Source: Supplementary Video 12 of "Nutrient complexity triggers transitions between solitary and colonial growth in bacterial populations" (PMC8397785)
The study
The authors grow the aquatic bacterium Caulobacter crescentus in microfluidic chambers fed with the polysaccharide xylan or its monosaccharide xylose, sometimes switching the medium, and follow single cells by time-lapse microscopy. Division gives a sessile stalked cell and a motile, flagellated swarmer cell.

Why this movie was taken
It is a mock-switch control. Cells are fed xylose, then the supply is exchanged for another xylose supply, to control for flow changes or artefacts of switching. The strain should be wild-type CB15 with constitutive mKate2, shown in false-colour magenta (as in the related figure; the video caption does not name the strain). Single panel: one chamber, 60 × 60 × 0.56 µm, holding cells in a monolayer; no scale bar. Images every 8 min at 30 °C. The printed clock runs from 0 h to 6 h, apparently in whole hours. The label changes from "Xylose" to "+Xylose" to mark the switch; new medium reaches cells about 20 min after a switch.

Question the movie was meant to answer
Do the number, positions or spacing of the cells change over time, and does anything differ before and after the mock switch?

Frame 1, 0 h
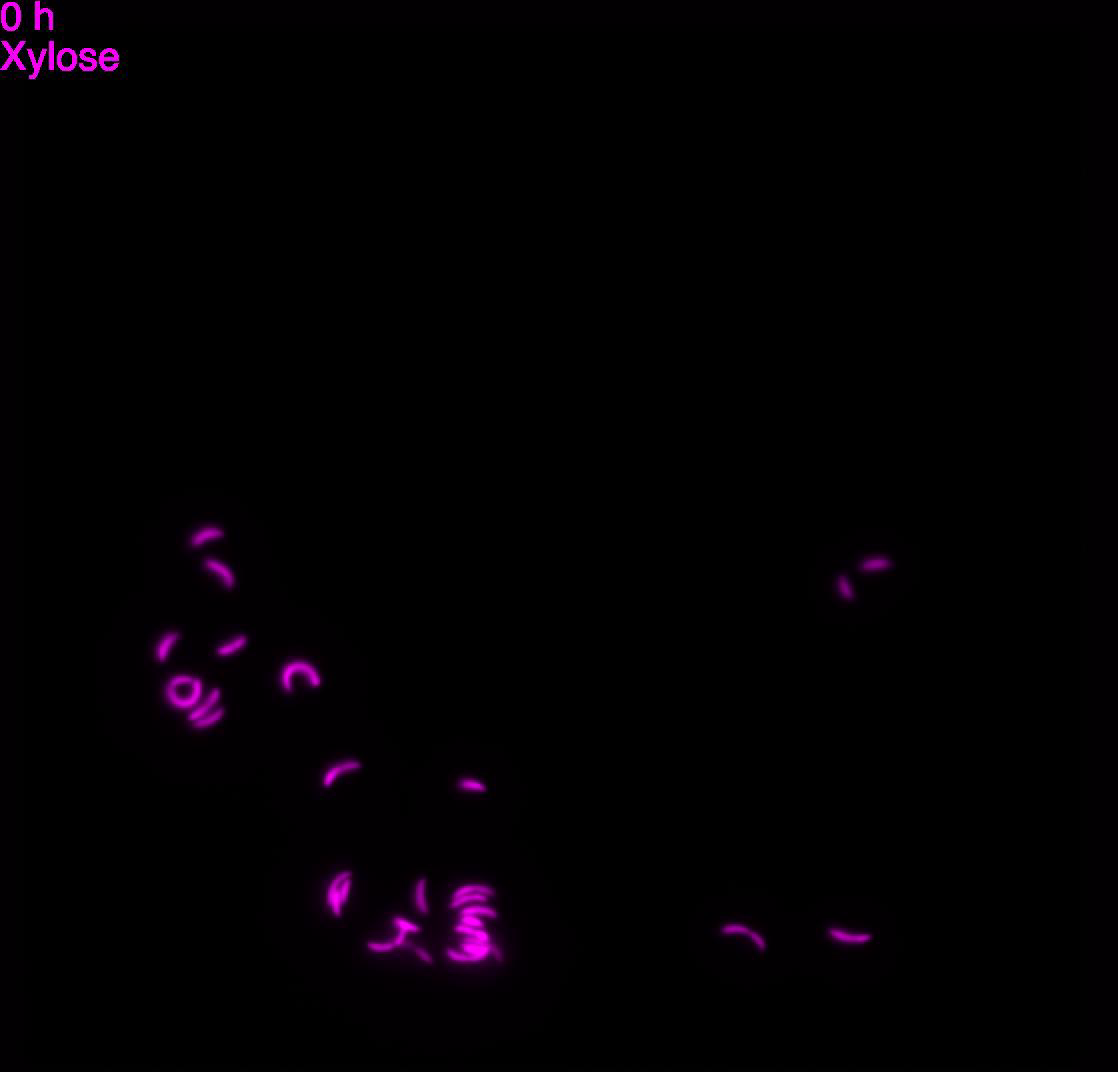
Each crescent is a *Caulobacter* cell filled with constitutive mKate2, so the signal shows where cells are and their shape, not how they sense xylose. The curvature is known to come from the filament protein crescentin, and the 0.56 µm ceiling keeps the cells in one layer. Xylose is a monosaccharide that cells can import directly, whereas xylan must first be cut up by secreted or surface enzymes whose products neighbours can share. Each division yields a stalked cell, which can anchor by its holdfast, and a swarmer that can swim off before differentiating. Crowding therefore depends on growth, attachment and how many daughters leave. Exchanging xylose for xylose should leave that balance alone, so any abrupt change would point to flow or handling.

At 0 h the population is sparse, roughly 30 cells, with much of the chamber unoccupied. Most cells are single or in loose pairs, but one group is stacked side by side, probably through retained daughters or attachment. A long cell with a thin waist, near the isolated cell at the far side, looks predivisional, suggesting active cycling. The C-shaped cell and the closed ring are probably elongated cells, though the ring could be two cells end to end. Stalks and flagella are not visible, so cell types and motility cannot be assigned from one frame.

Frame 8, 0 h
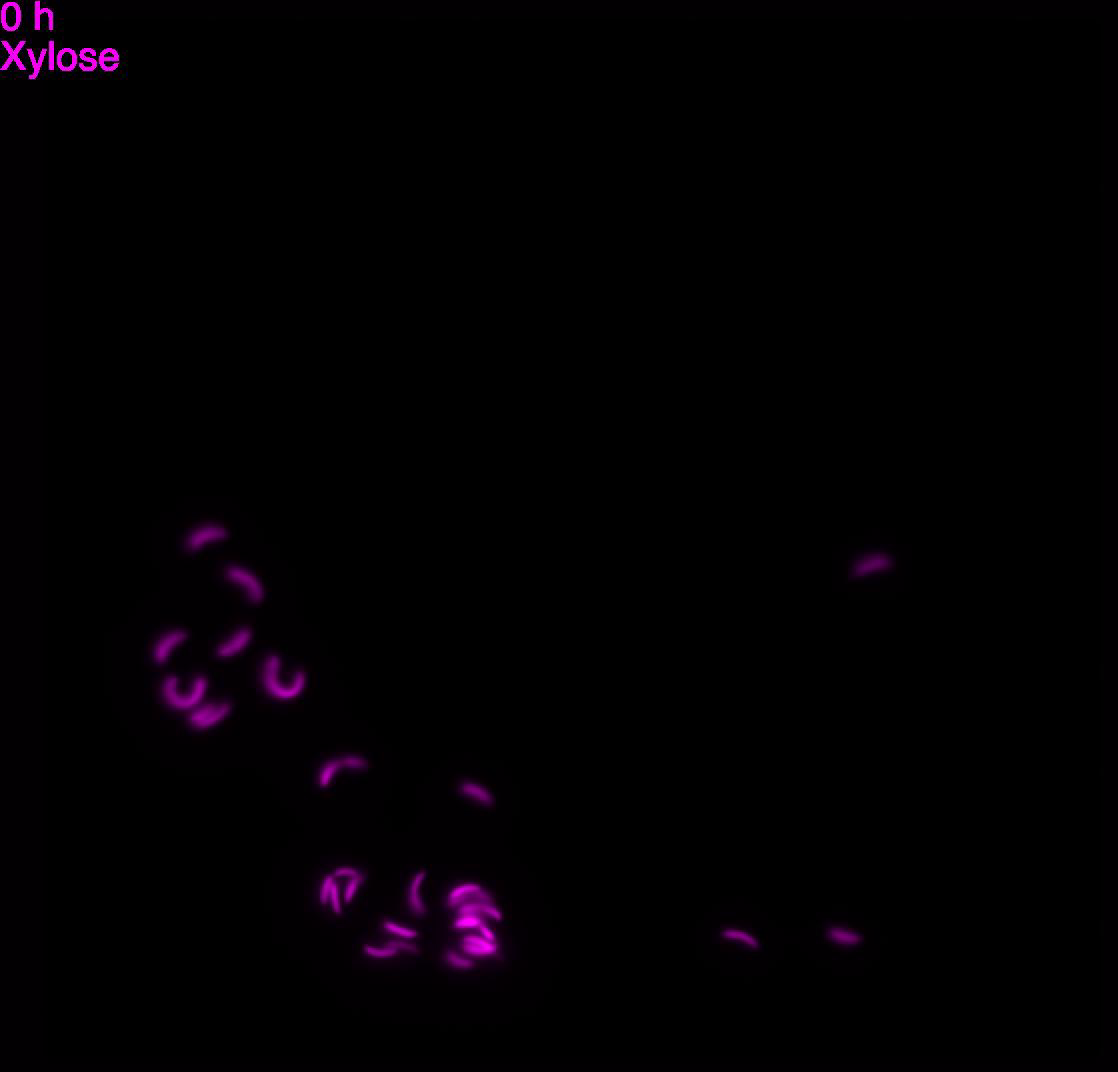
The population is cycling on xylose, but departing daughters largely cancel the gain from division, so cell number hardly changes. The predivisional cell noted earlier loses one half and leaves a single short cell behind. Its neighbour then lengthens, pinches at its middle and also ends as one short cell. This fits division in which a stalked daughter stays by its holdfast while a swarmer swims or is washed away, although neither stalk nor flagellum is visible. In the distant pair, the small cell moves around its partner, jumps roughly 6 to 7 µm away, stays there for about 16 min and then vanishes, probably a swarmer that paused before leaving.

The closed ring behaves as one strongly curved cell near division: an end segment swings on its joint across the inside of the ring and leaves, and the rest remains as a U. Two touching cells are not excluded. The C-shaped cell swings around, perhaps tethered at one pole, and ends as a second U. The short lone cell lengthens, and the curved cell nearby now has a waist. The clusters shed daughters too: the fan splays apart, the middle group loses a short cell, and the stack's lowest crescent is left shorter. The dimmer mKate2 accompanies blurring, so focus drift probably explains it.

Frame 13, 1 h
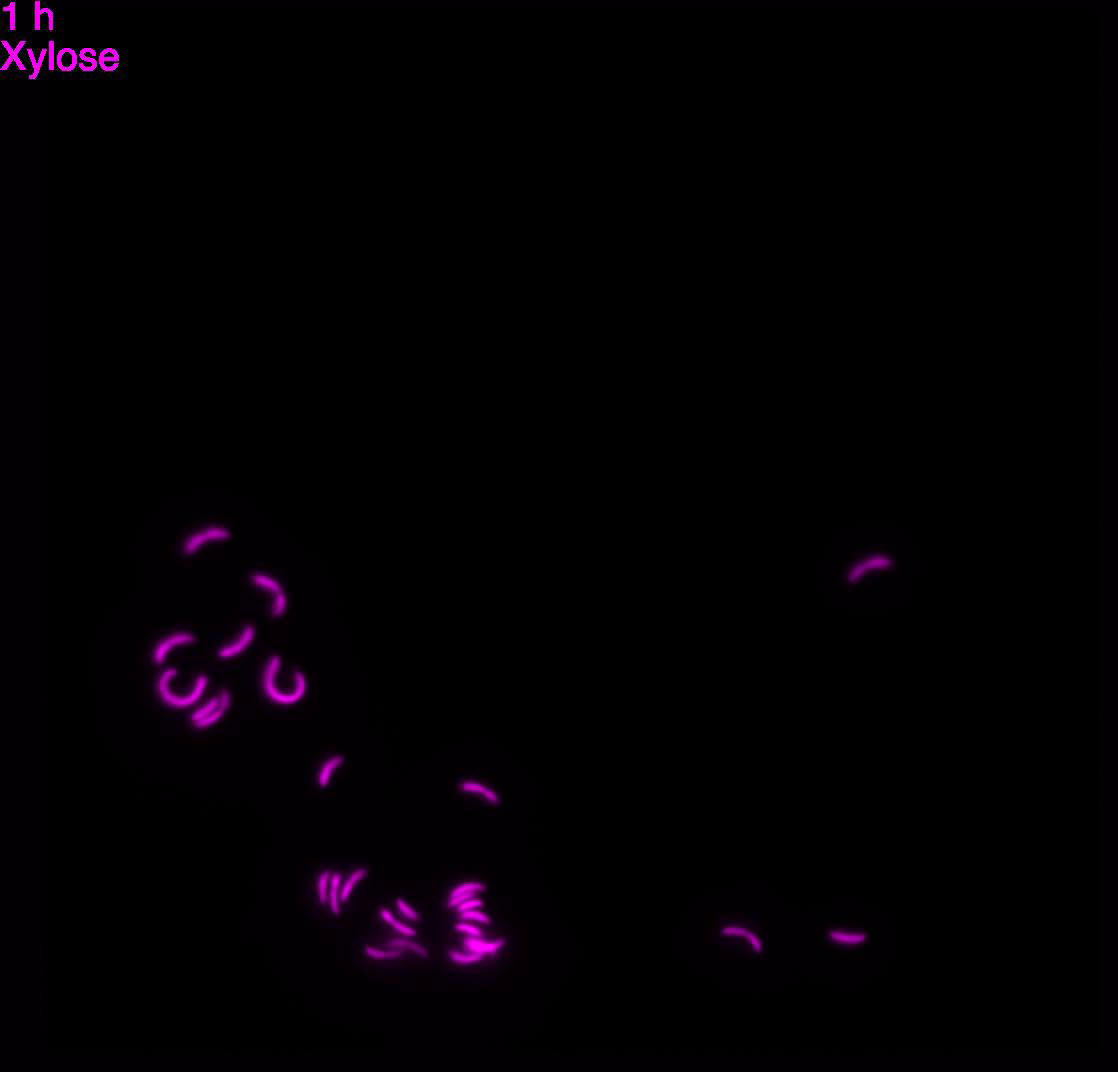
The population is growing mostly by cell elongation, while daughters leave as they separate, so biomass per resident cell rises but the chamber does not fill. The linked pair between the two main groups loses one partner abruptly, and the remaining short cell keeps its place. The cap-like cell over the small fan also goes, leaving three. Beside the stack, a curved cell pinches and ends as one short cell. Swarmer release from anchored stalked cells probably explains these losses, though flow could also carry off a detached daughter.

The isolated cells lengthen in place, and one near the top of the upper group swings and kinks sharply at its middle, probably late in division. The former ring lengthens from a U until it nearly closes into a C, as one strongly curved cell growing along its arc would. The neighbouring U, which began as the C-shaped cell, lengthens in the same way. mKate2 brightens as focus sharpens, supporting the focus explanation. All this precedes the mock switch, making it the baseline.

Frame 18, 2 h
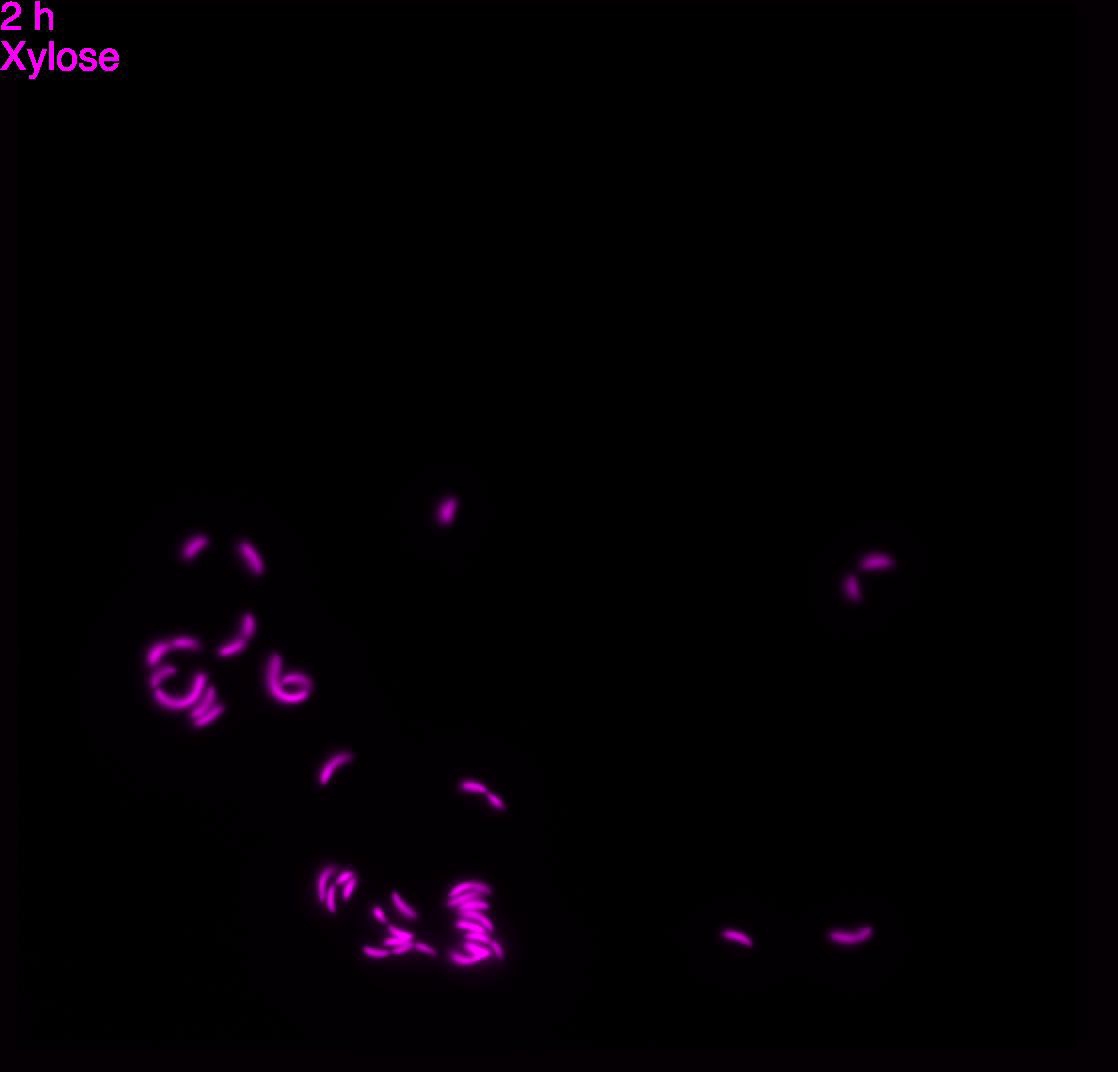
The population now gains cells: many on xylose complete division together and most daughters stay, so the near-balance of departures seen earlier no longer holds. The far isolated cell deepens its waist and separates into two cells in a V. The cap above the former ring, now C-shaped, almost splits, and the C itself nearly pinches off a short segment at its tip without releasing it. One fan cell folds its daughters side by side, a hint of how groups thicken. The middle group and stack also gain cells.

Some release continues. The kinked cell and a lower isolated cell each leave one short cell. The neighbour atop the upper group divides, its inner daughter briefly lies against the kinked cell's survivor, then leaves. A lone cell appears in open space in the same step, so it may be this daughter, and 8 min later a lone cell sits about 10 µm farther on, as a swarmer could.

The second curved cell, the U that began as the C-shaped one, curls its growing end inside itself, favouring one strongly curved, elongated cell with delayed division. No switch has occurred yet, so this increase is growth on xylose.

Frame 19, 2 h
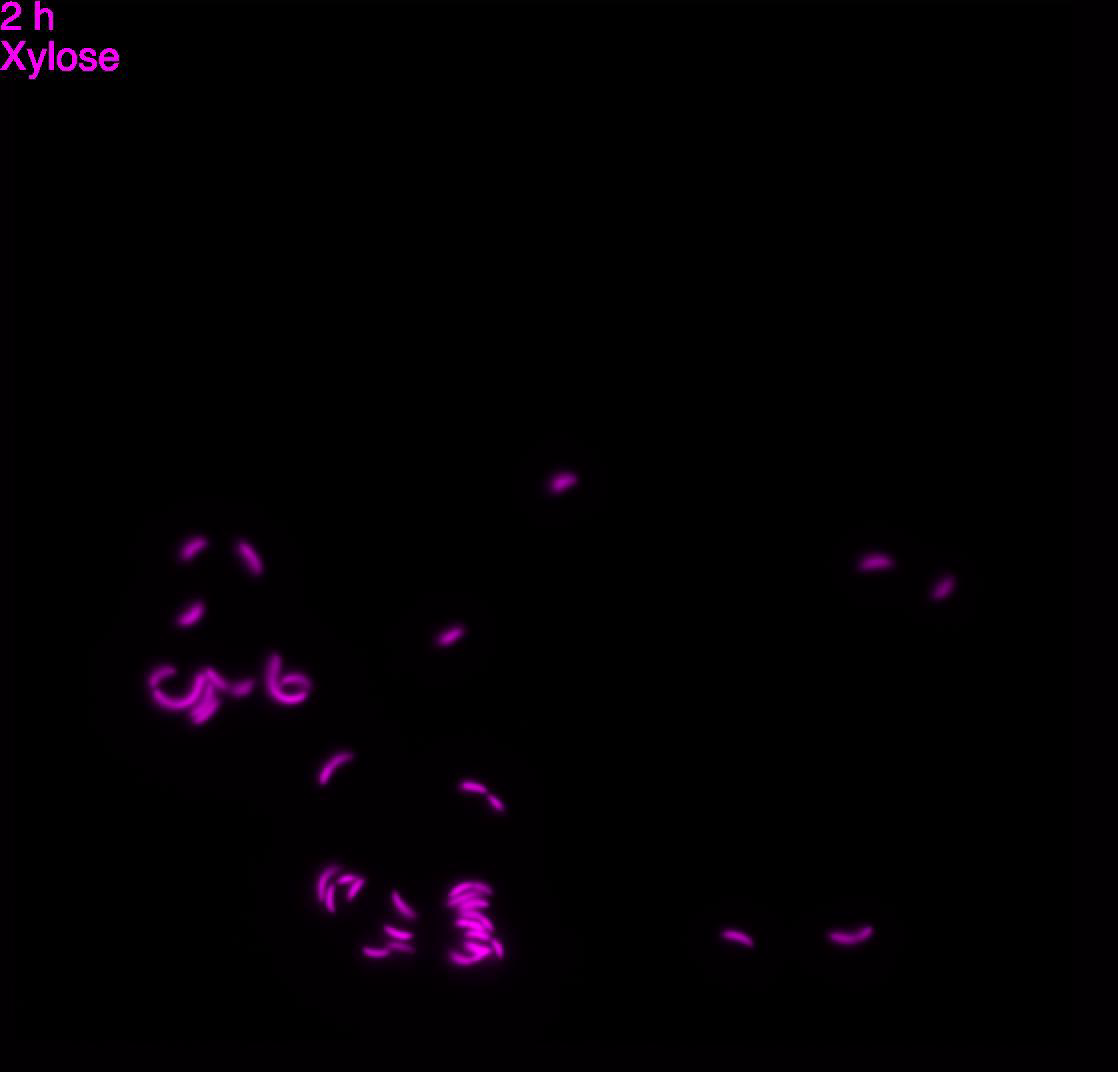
The population is now shedding and relocating daughters, so much of the retention I described was short-lived and the gain in cells stalls or slightly reverses. The middle group loses about three cells, including its small upper member, and the two-part cap above the C-shaped cell leaves its place. The linked pair beside it also breaks from its old position. Single cells appear nearby and in open space, and two now touch or lie beside the C group, but their parentage cannot be traced between frames.

In the far V, the upper cell holds while its partner's place empties and a similar short cell sits about 5 µm away. This fits a held stalked daughter and a mobile swarmer, though flow could also displace unattached cells.

The C, the U and the stack barely move, which argues against a chamber-wide disturbance. The fan's folded daughters open apart, while the lower linked pair stays together. The mock switch is still to come.

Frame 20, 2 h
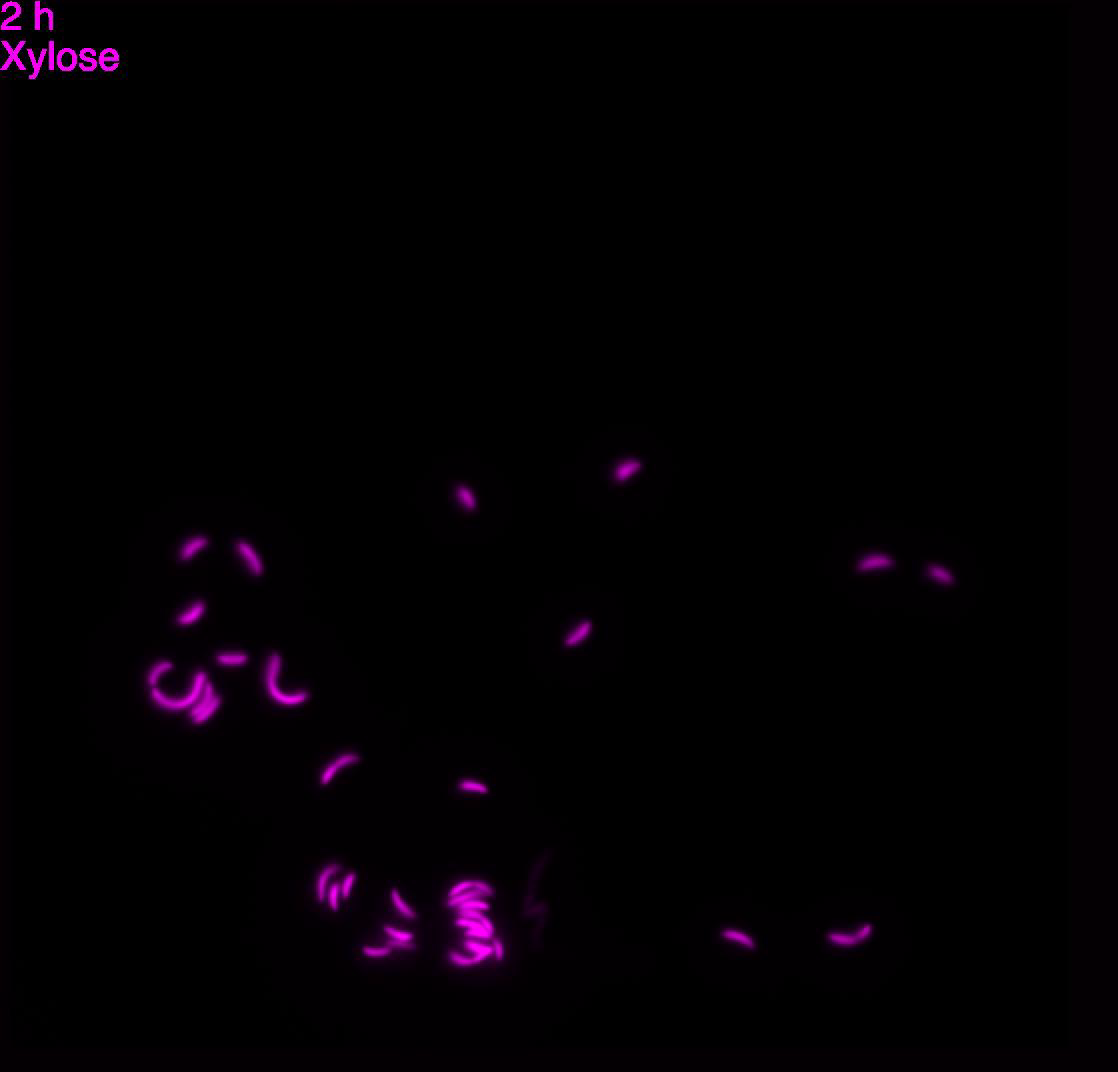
Swarmer release dominates this interval: daughters leave their sisters while the long-term residents stay put, so cell number stays roughly flat. The U-shaped cell loses its curled inner arm and keeps a J-shaped body. That supports one long, curved cell dividing late, though the J remains longer than its neighbours. The linked pair loses its smaller partner, the fan loses one of its two folded daughters, and a cell leaves the tight group beside the C.

Three lone cells now occupy open space where there were two, none in a previous position, so they are probably swarmers, though their parents are untraceable. Beside the stack, a faint kinked streak of mKate2 appears, probably a cell moving during the exposure. Its zigzag fits swimming with reversals better than steady flow, the most direct hint of motility so far.

The curved cell near the far lower edge deepens its waist, so division continues, still before the mock switch.

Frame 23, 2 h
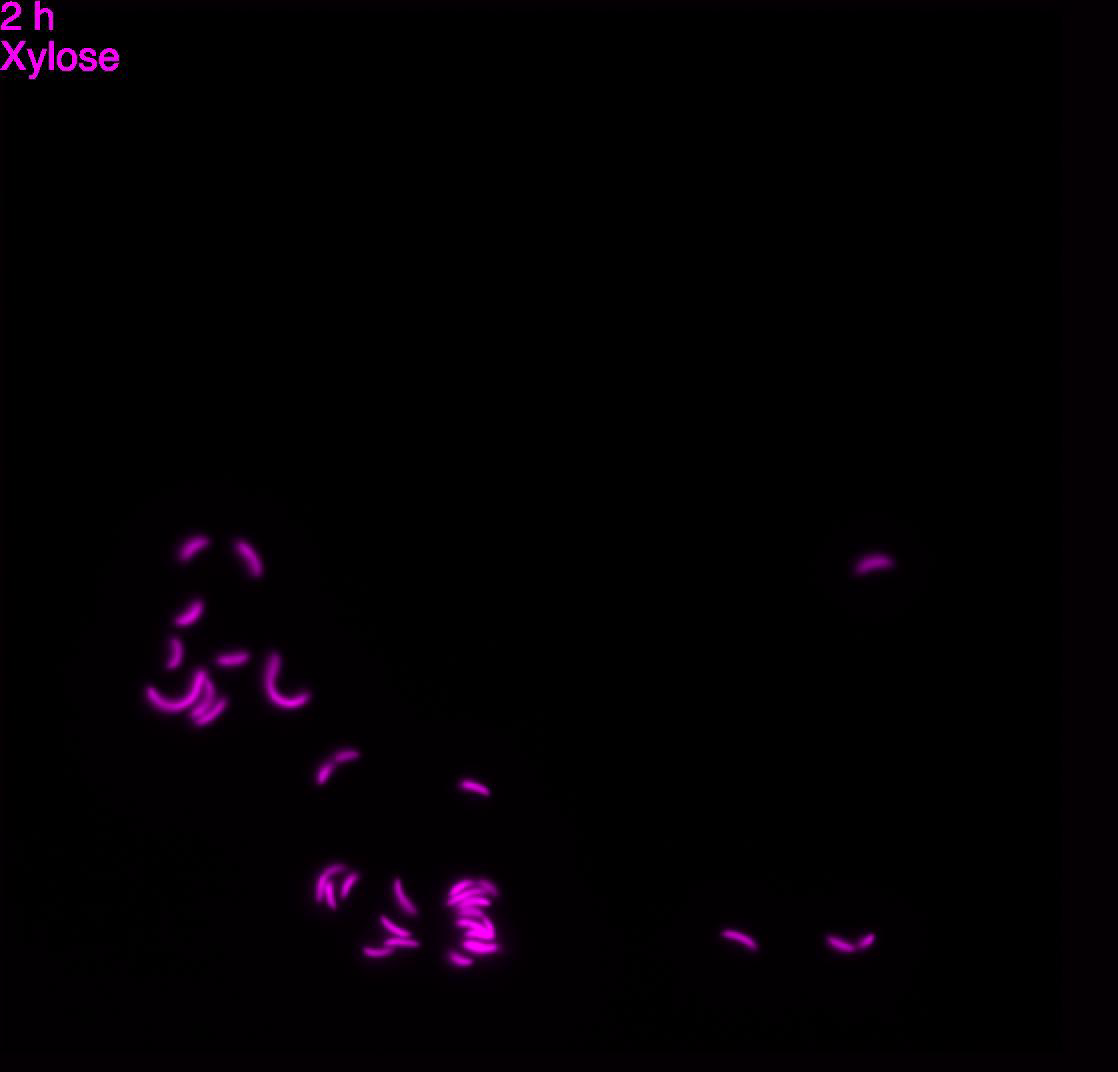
The chamber loses its free cells while the attached population keeps dividing, so overall cell number dips slightly. All three lone cells in open space are gone within about 8 min. A single one then sits at a new spot, and it too is absent 8 min later. The far V's displaced partner vanishes as well, while its sister holds position. Such quick turnover fits swarmers swimming out through the chamber opening, though flow could carry off anything unattached.

Among residents, the curved cell between the two groups pinches and is now two short cells almost end to end. The C's short segment swings off its tip and stays just above it, so it may be held by its own attachment. The linked pair at the far lower edge narrows further at its junction, near separation. The stack loses its small flanking cell, and its lowest cell is now shorter. The J-shaped cell barely changes. Xylose feeding is still unswitched, so open space can empty without any medium change.

